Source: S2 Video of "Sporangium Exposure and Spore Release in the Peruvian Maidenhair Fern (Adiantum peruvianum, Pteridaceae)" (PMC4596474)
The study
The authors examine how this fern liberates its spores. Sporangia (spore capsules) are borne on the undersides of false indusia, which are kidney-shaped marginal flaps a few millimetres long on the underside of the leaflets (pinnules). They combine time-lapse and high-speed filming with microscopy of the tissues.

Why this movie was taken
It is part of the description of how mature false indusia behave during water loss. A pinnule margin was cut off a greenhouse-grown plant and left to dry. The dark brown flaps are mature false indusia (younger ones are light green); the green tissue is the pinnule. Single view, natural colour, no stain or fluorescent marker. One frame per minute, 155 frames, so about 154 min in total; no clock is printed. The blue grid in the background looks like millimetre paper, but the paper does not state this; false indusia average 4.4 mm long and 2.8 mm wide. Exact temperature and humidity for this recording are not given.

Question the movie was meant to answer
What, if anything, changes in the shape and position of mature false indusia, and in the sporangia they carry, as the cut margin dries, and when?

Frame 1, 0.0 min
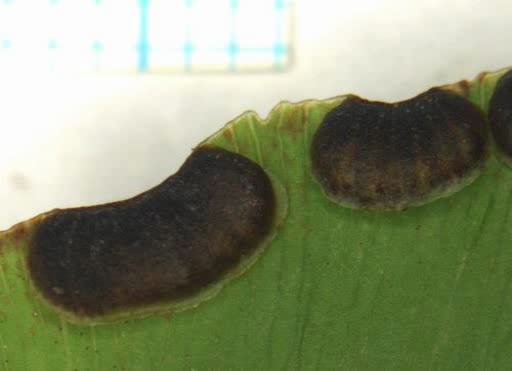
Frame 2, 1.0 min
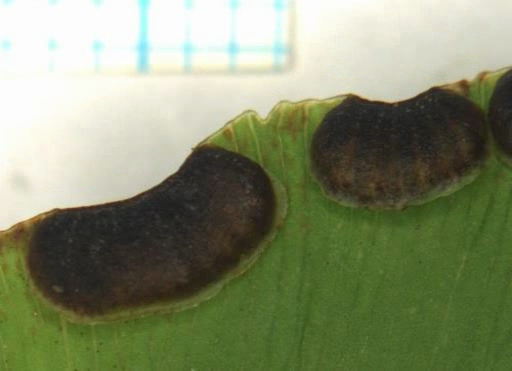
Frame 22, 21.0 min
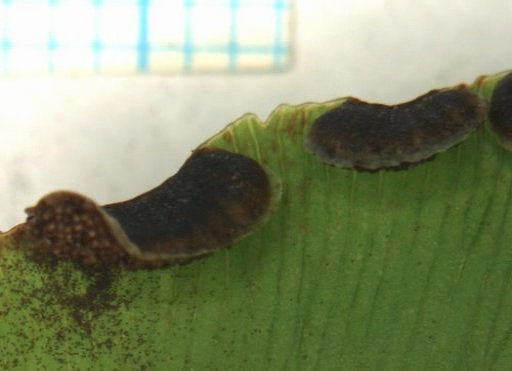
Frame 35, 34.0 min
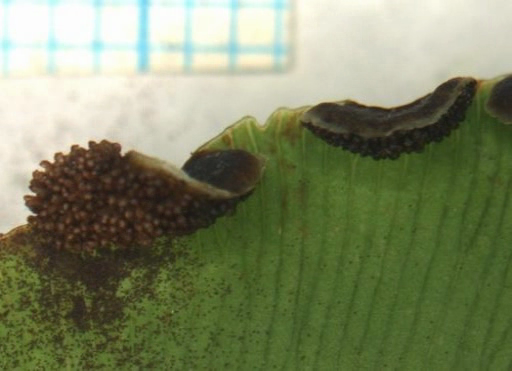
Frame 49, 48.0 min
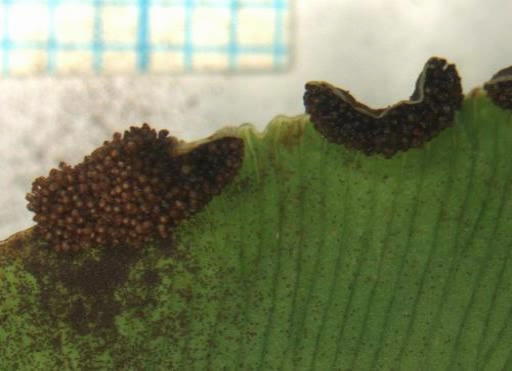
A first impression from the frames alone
Probable spores escape from a flap that still looks closed, and its sporangia are already brown when first seen. Seen: dark particles collect on the lamina beside one end of the larger flap from about 2 to 3 min and are plain by 8 to 13 min. Packed sporangia become visible only at about 15 to 17 min, already brown. Sporangia exposed later, at the flap's far end and on the smaller flap, first appear dark. Inference: sporangia at that end probably dried and began firing inside the pocket, so eversion did not start release there. Local maturity, or a slight lift at that end before filming, could explain the difference. The particles are assumed to be spores.

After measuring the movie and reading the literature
Fern spores appear before capsules become visible
In one of four mature maidenhair-fern flaps watched while drying, spore-sized specks collected beside one end about ten minutes before any spore capsule could be seen there, although the rim at that end was already beginning to lift.

What could not be tested comes first: there is no edge view of the rim, the specks were not identified, the time from cutting to filming is unknown, and the effect does not recur in the two other movies that could show it. It is seen in 1 of 4 mature flaps, at one end.

The flaps of this fern are thought to act as lids that keep the spore capsules moist, then turn inside out on drying so that the uncovered capsules fire. The source paper presumes that the closed cavity hinders ejection before opening, and says capsules start to move once exposed.

The left end of the larger S2 flap departs from that order. From 2-3 min spore-sized specks collect beside it. Newly darkened pixels rise from 7 at frame 2 to 100 at frame 4, 358 at frame 10 and 851 at frame 17, while the box below the small flap reads zero through frame 13 and fills later. Capsules first show as a thin strip at frames 13-14 and plainly at 16-17, so specks lead by about 10-14 min. When uncovered, the capsules are already brown: red median 54-60, against 34-40 for those freshly uncovered on the small flap and at the far end. The red-green ratio does not separate them. The paper labels brown capsules empty and dark ones full.

'Still closed' is too strong. Rim lift is within noise at frame 3 but clear from about frame 4, so most of the early accumulation comes with a lifting rim. Firing in a sealed pocket is not shown.

Rim motion alone does not explain it: the small flap's rim retreats at a similar rate with no specks below it through frame 13. Specks do begin there at frames 14-18, soon after its first capsules show. Because the right lamina fills on the same course they may come from the larger flap, but that is not settled. Its capsules begin to redden only at about frames 44-48. In S1 and S13 capsules are uncovered long before spores appear.

The simplest reading, inferred, is that capsules at this end were riper or drier and fired through a narrow slit. A nick or lift before filming, or spores loosened by handling, remain possible. Fig 2C, where side and rim capsules empty first in a detached flap, is the nearest known result; what is left as new is release before visible exposure, in one flap. Neither the paper nor the searches report it, but older fern literature was out of reach. Edge-on filming with a spore trap, begun before the cut, would decide it.

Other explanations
(1) Firing inside a sealed pocket before any lift, spores spilling later: about 15%. For: specks at f3, before lift is resolved; sporangia brown when uncovered; a heap emerging at f10-12. Against: specks outside the rim need an exit, lift is clear by f4, and no edge view exists.
(2) A nick, gap or slight lift at that end before filming: about 35%, overlapping with the best explanation. For: release starts almost at once. Against: the f1 rim looks continuous, but a top view cannot exclude a slit.
(3) Spores fired or loosened earlier, including during cutting and handling, and spilled by rim motion: about 15%. Fits the heap; fits the scattered single specks, up to about 50 px from the rim, less well.
(4) Dust, lamina marks or compression: under 3%; the specks are local, persistent and merge into the later layer.
(5) Brown colour from lighting, focus or green contamination: about 10%; R/G does not separate the groups, though R-B and the eye do.

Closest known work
PMC4596474, the source paper, opened: same movie; exposure then release, with the closed flap presumed to prevent release. Its Fig 2C already shows side and rim sporangia emptying first, in a detached flap. Left as new: spore-sized specks outside one end before sporangia are visible there, in 1 of 4 flaps.
PMC12407044, fern spore dispersal review, opened by passages on indusium, annulus and sporangium: cites ejection mechanisms and speeds; the passages returned say nothing about release under an indusium.
PMC9100820 and PMC5543276: search openings only, not read; sporangium development and taxonomy. Six searches gave nothing closer. Ingold, King and Schneller, cited by the source paper, were not reachable, so absence in print is weakly tested.

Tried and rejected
Drift as the source of specks: rejected. Local-maximum particle count: non-zero baseline from vein marks and saturation. Whole-lamina event detection: contaminated along retreating rims, so fixed boxes were preferred. Green-index cover: too insensitive for sparse specks. Unmasked box colour: contaminated by green lamina; masked version used, in which R/G still fails to separate the groups. Pixel counts after about f25 fall as specks merge and are not spore numbers.
Withdrawn from the first version: that the small flap holds its spores for half an hour or more (only its colour delay is measured), that its rim moves at least as fast (it is similar), that its lamina is clear until f16-20 (zero through f13), and the vanish count of 25 (it is 24).

